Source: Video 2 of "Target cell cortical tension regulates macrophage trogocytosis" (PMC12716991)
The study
Macrophages can take small membrane bites from a target (trogocytosis) or engulf it whole (phagocytosis). The authors offer mouse macrophages antibody-coated cells or giant unilamellar vesicles (GUVs, lipid-only cell mimics) and measure target surface tension by micropipette aspiration.

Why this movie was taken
It is one of several examples in which the tension of a single GUV is changed by pipette suction while macrophages touch it. Green: macrophages (CellTracker Green in the cytosol, LifeAct-GFP for actin; probably the RAW 264.7 line, not stated for this movie). Magenta: the GUV, coated with AlexaFluor 647 anti-biotin antibody. White: overlap of green and magenta. A white arrow appears when suction is applied, and tension is printed at top right (3.63 mN/m in the last frame). Single panel, confocal, 28 frames; the printed clock runs from 0 to 918 s, on average about 34 s per frame. No scale bar is seen in the first and last frames; GUVs were selected at about 5–20 µm in diameter.

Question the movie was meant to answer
How do macrophages touching the GUV behave before and after suction is applied to it, and does their behaviour change?

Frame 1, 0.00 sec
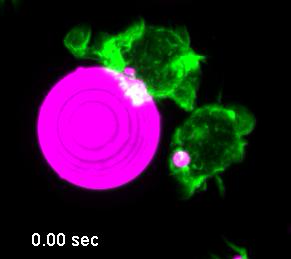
Two macrophages are meeting a lipid-only target that cannot respond actively: a giant vesicle with no cytoskeleton, whose mechanics come from its membrane and the pressure across it. Its anti-biotin antibody coat should engage the macrophages' Fc receptors, which in other work signal through Src-family kinases and Syk to drive actin assembly. That actin can advance as a cup around the whole target, or it can help pinch off a membrane bite. Pulling out a bite means bending and stretching target membrane, so surface tension could plausibly influence which outcome wins; suction will test this on one vesicle.

For now no suction arrow or tension value is shown, and the vesicle is round and far from enclosed. The upper macrophage has already engaged it: macrophage signal overlaps the antibody coat in a restricted patch, and a bright, probably actin-rich protrusion sits beside it. The vesicle appears as a filled disc, probably a projection through depth, so this patch may lie over its surface rather than inside it. A small antibody-positive body at this contact could be a forming bite. The neighbouring macrophage, separated by a gap, carries a rounder one at its near edge, possibly from an earlier bite or a small vesicle; one frame cannot tell.

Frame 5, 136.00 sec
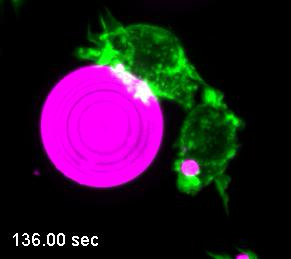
With no suction yet applied, the upper macrophage keeps hold of the vesicle but does not advance around it. Over 136 s its overlap patch evens out into a more continuous band along the same contact, reaching slightly farther at one end without covering more vesicle surface, while the free surface stays round and bare. Fc receptor signalling is probably sustaining local actin assembly and adhesion here without driving a full cup; in other work Fc receptor cups form around red cells within 2–3 min (PMC7948798), so this contact is slow or stalled.

The small antibody-positive body persists throughout. It sinks closer to the vesicle rim by 68 s, creeps along the contact away from the neighbour, and at 102–136 s becomes strongly overlapped by macrophage signal. The cell has probably gathered actin around it, as for a bite in progress, though it has not separated.

The neighbour still does not touch the vesicle. It pushes an actin-rich protrusion toward the upper macrophage and carries its round antibody-positive body along at nearly constant size. That body is therefore firmly held, perhaps already internalised, though its origin predates the movie.

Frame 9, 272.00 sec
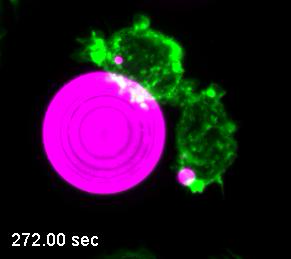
The upper macrophage now appears to take a bite of the vesicle: trogocytosis, still without suction. The antibody-positive body that has sat at the contact from the start stands out as a knob at 170 s, still strongly overlapped by macrophage signal. That overlap falls by about half at 204 s; by 238 s the body protrudes beyond the vesicle rim, looking rounded and almost or fully separate, and at 272 s it is clear of the vesicle and farther into the cell. The sequence suits a local actin coat that helped draw membrane off and was then shed, after which the cell carried the body inward. Because the body was already present at 0 s, it may have been an unfinished bite or a small vesicle stuck to the large one; only its removal is seen here. The vesicle stays round and the same size, so such a small loss costs it little membrane. The overlap band persists without becoming a cup, so the cell nibbles while holding on.

The neighbour joins the upper macrophage but not the vesicle. Its round body now bulges from the cell margin against an actin-rich patch, making my suggestion of internalisation less likely than surface grip.

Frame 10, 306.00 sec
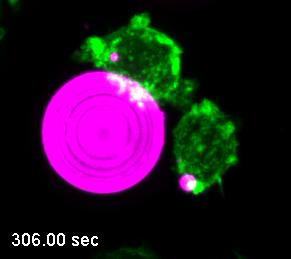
The upper macrophage keeps its bite and its grip, with no sign of a cup. The bite lies slightly farther from the vesicle than at 272 s, consistent with being held inside the cell, and the overlap band keeps the same extent. Nothing here shows a change in target tension: no suction arrow, value or aspirated tongue is visible.

The vesicle stays round. A small antibody-positive bump sits on its bare margin on the side facing the neighbour, like others seen on the bare surface at 0, 34, 68, 102 and 204 s. These are probably tiny vesicles or membrane folds riding on a fluid surface. They matter because an antibody-coated speck of this kind could be collected by a macrophage without any membrane being torn from the large vesicle.

The neighbour loses its bridge to the upper macrophage and becomes more compact, probably by retracting, and still has a gap between it and the vesicle. Its round antibody-positive body stays attached, and the overlap with the adjacent actin-rich patch widens. The cell may be starting to wrap it, though a small rotation would look similar.

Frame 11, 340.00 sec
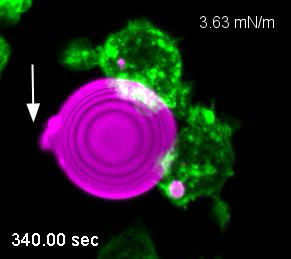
Suction has now put the vesicle under tension: 3.63 mN/m is printed, and a short membrane tongue is drawn out on the side away from the neighbouring macrophage. In a fluid lipid membrane, tension spreads almost at once, so both macrophages should meet a stiffer target in which drawing out a bite costs more work.

The step into suction is not a clean before-and-after pair. The antibody is displayed far less saturated, extra cells appear at the field edges and both macrophages change texture at once, so the imaging was probably reset or interrupted and more than 34 s may have passed.

The neighbour now overlaps the vesicle in a new patch, and the vesicle margin is dented there by a few per cent of its radius. The vesicle has moved toward the neighbour, but the neighbour's round body has also moved toward the vesicle, so pipette displacement and the cell's own spreading may both have made this contact. That round body now has macrophage signal around its whole rim rather than on one side, consistent with further wrapping, or with rotation.

The upper macrophage keeps its earlier bite, and its overlap covers about a third more vesicle surface than before. That could be an early cup, but it arises across the interruption, so a response to tension is not yet shown.

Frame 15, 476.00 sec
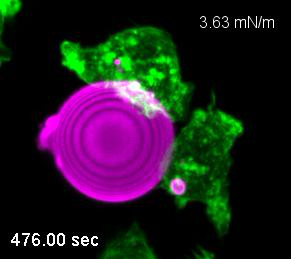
The upper macrophage reshapes under sustained target tension, spreading along the vesicle and beginning to raise membrane at one end of the contact. Its side lobe, joined at 340 s by a narrow neck, broadens into the cell body and ends in a bright, probably actin-rich edge, while the cell margin comes to lie over slightly more of the vesicle's adjoining shoulder. The overlap becomes more streaked but neither much larger nor brighter overall; a thin strip reaches toward the neighbour at 408–442 s and is weaker by 476 s. Fc receptor-driven actin may be starting a cup, though most of the vesicle remains bare. At 476 s a low antibody-positive bulge, about a twentieth of the vesicle's radius, rises from the shoulder under strong macrophage overlap, possibly the start of another pull. The earlier bite stays inside the cell, with a fainter antibody-positive speck beside it.

The neighbour responds differently. Its overlap patch fades to a thin, dim strip as the cell extends lobes away from the vesicle, so its contact at 340 s has weakened, although the shallow dent there persists. Its round antibody-positive body keeps a ring of overlap, consistent with continued wrapping. Tension alone has therefore not triggered engulfment by both cells within about 136 s.

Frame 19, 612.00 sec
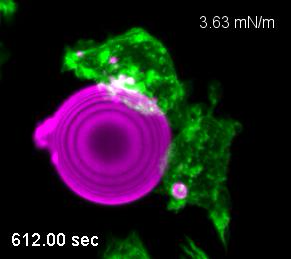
The upper macrophage concentrates its effort at one end of the contact instead of advancing a cup, weakening my early-cup reading. The low bulge at the vesicle's shoulder grows from 544 s: by 578 s two antibody-positive lobes push into the cell beside an actin-rich patch, and by 612 s they form a thicker cluster rising about 15% of the vesicle's radius above its rim. Actin is probably pulling on antibody-coated membrane there, as in a bite attempt under tension, though the lobes still adjoin the vesicle and a fold of the contact seen through depth could look similar. Elsewhere the overlap dims and covers less vesicle after 544 s, as if the cell were trading spread contact for a local pull.

The earlier bite stays in place. A new antibody-positive speck at the side lobe's tip appears only at 612 s, far from the contact, so it may be captured debris.

The neighbour's overlap brightens briefly at 510–544 s, then fades as the cell spreads toward the upper macrophage: a tentative grip rather than engulfment. Its round body is unchanged.

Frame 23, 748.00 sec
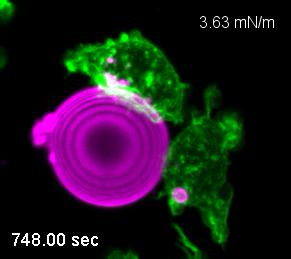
The upper macrophage pulls its lobes farther in despite sustained target tension. Its antibody-positive cluster condenses into a bright wedge by 680 s and by 714 s reaches more than a fifth of the vesicle's radius beyond the rim. There it resolves into bodies just inside the cell, with an actin-rich strip between part of the cluster and the vesicle. That is consistent with actin squeezing behind drawn-out membrane, but strong overlap still joins one end to the contact at 748 s, so complete scission is not shown. A much fainter antibody-positive speck, close to the cluster at 612–646 s, stands apart by 680 s and lies deeper in the cell by 748 s. This may be a small fragment taken up under tension, although its origin is not resolved.

The contact signal, which had weakened by 680 s, strengthens again by 748 s without spreading far along the vesicle. This probably reflects renewed actin assembly. The earlier bite remains, briefly gaining overlap at 680–714 s, whereas the side-lobe speck is gone by 646 s, favouring debris.

The neighbour withdraws from the upper macrophage, opening a gap, and keeps only a faint edge contact with the vesicle. Its round body shows no clear progress in wrapping.

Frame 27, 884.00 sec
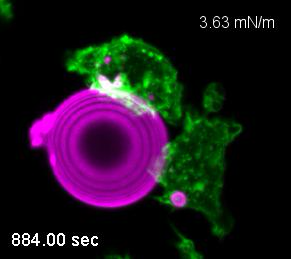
The upper macrophage keeps pulling at the tense vesicle without clearly freeing its main bite. The cluster separates into two blunt lobes, with antibody-rich tips pointing into the cell and bases of strong macrophage overlap that still join the contact at 884 s. Actin is probably gathered around their bases, but whether it is squeezing necks or simply anchoring them is unresolved, so my hint of near-scission at 748 s looks premature. Toward the other end of the contact, a tiny antibody-positive bump on the rim rises by 816 s and stands just apart inside the cell by 850–884 s. This may be a small bite completed under tension, although drift in depth could mimic it. The fainter speck that left the cluster earlier is still deeper at 816 s, then becomes hard to follow. The band does not lengthen and covers less vesicle than at 748 s, arguing against a cup.

The neighbour re-engages: its faint edge contact widens into a streaky overlap patch by 850–884 s, probably a thin lamella spreading over antibody. This is greater than its recent contact but still covers little of the vesicle. Its round body remains at the cell margin, without clear further wrapping.

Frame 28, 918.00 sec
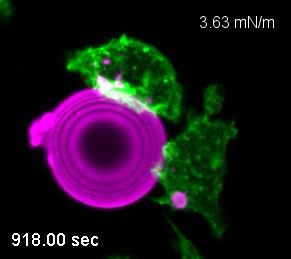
The upper macrophage is still working at its bite as the movie ends, without freeing it clearly. One of its two antibody-positive lobes rounds up beside an actin-rich patch, and a dimmer tip now extends from it deeper into the cell. Actin is probably drawing membrane inward and narrowing the lobe's base, though the tip could be a small fragment coming away. The other lobe stays broadly joined to the contact. The band becomes more uniformly overlapped but narrower, drawing back toward the vesicle's rim rather than advancing over it, the opposite of a growing cup. The earlier bite remains inside; the tiny speck near the other end of the contact lies closer to the vesicle again, so its release is less certain.

The neighbour's streaky patch breaks into two edge foci, so its lamella did not lead to engulfment. Its round body keeps only a faint ring that has dimmed along with the rest of the cell, leaving wrapping unproven.

Over about 580 s at 3.63 mN/m, this vesicle was gripped and pulled but not engulfed. The clearest bite came before suction. Tension may hinder scission, but one vesicle without an untensed control cannot establish that.

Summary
Macrophages probably grip the antibody coat through Fc receptors and use actin to pull or spread on it, while the passive vesicle resists through membrane tension. Before suction, the upper macrophage held a restricted contact without forming a cup and appeared to take a bite. An antibody-positive body was at the contact from 0 s, became strongly overlapped by macrophage signal at 102–170 s, lost most of that overlap by 204–238 s, and was clear of the vesicle and deeper in the cell at 272 s.

Suction was evident by 340 s, with a membrane tongue and a tension of 3.63 mN/m. The upper macrophage's contact was then about a third larger, and the cell flattened against the vesicle by 476 s. The contact did not grow into a cup: it stayed large until about 544 s and had lost roughly 40% of its area by 918 s. Meanwhile the cell raised antibody-positive lobes, from a low bulge at 476 s to more than a fifth of the vesicle's radius at 714 s; most still appeared attached at 918 s. A faint speck that left the cluster and moved inward at 612–816 s, and another near the other end of the contact at 850–884 s, may be small pieces taken under tension. The neighbour, touching the vesicle from 340 s, made weak, fluctuating contacts that ended as two edge foci. Neither macrophage engulfed the vesicle.

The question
The movie answers partly. Behaviour does change: a compact cell that removed one discrete body (by 238–272 s) becomes a spread cell with a larger contact (340–544 s), then a cell pulling lobes it does not clearly free (578–918 s). This fits tension hindering scission, yet bite-like activity did not stop and no cup formed. In simulations, raising target membrane tension shifts the outcome from biting through pushing to engulfment (PMC12869388). A companion movie from this study shows what engulfment looks like: at 3.68 mN/m, macrophage signal covers most of a vesicle narrower than the cell within about 400 s of suction. That did not happen here. Tension cannot be isolated as the cause, because the imaging appears reset or interrupted between 306 and 340 s, suction also moved the vesicle, contact time increased and no pre-suction tension is printed. The vesicle is also wider than either macrophage's body, so lack of engulfment may reflect its size.

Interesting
1. The upper macrophage keeps drawing out antibody-coated membrane at high tension, but the lobes stay joined for over 300 s, whereas the earlier body came away within about 70 s of its strongest overlap. Pulling and scission may therefore differ in their sensitivity to tension. Confidence is moderate for the lobes and low for the cause, since the earlier body may have been a small vesicle stuck to the surface. Label the vesicle lipid and lumen separately and image necks at higher resolution at several tensions. (The dimming of antibody over the vesicle's centre from 374 s is not depletion into the contact: the centre loses about 80% while the rim loses almost nothing, as expected if one pole leaves the imaged depth.)

2. The tongue lengthens by roughly a third between 340 and 918 s while the vesicle's radius shrinks by about 2%, at unchanged printed tension. The vesicle may be losing some 6% of its volume, freeing membrane area for the pipette and perhaps for the macrophage's lobes. Confidence is moderate for the changes and low for cause, because drift in depth could contribute. Aspirate vesicles without macrophages and track tongue length, volume and a trapped dye.

3. The neighbour holds its round antibody-positive body at nearly constant size throughout, with overlap around its whole rim from 340 s that later dims along with the cell. This could be stalled uptake or a closed compartment. Confidence is high for persistence and low for internalisation. Add a membrane-impermeant antibody stain or a pH-sensitive target dye.

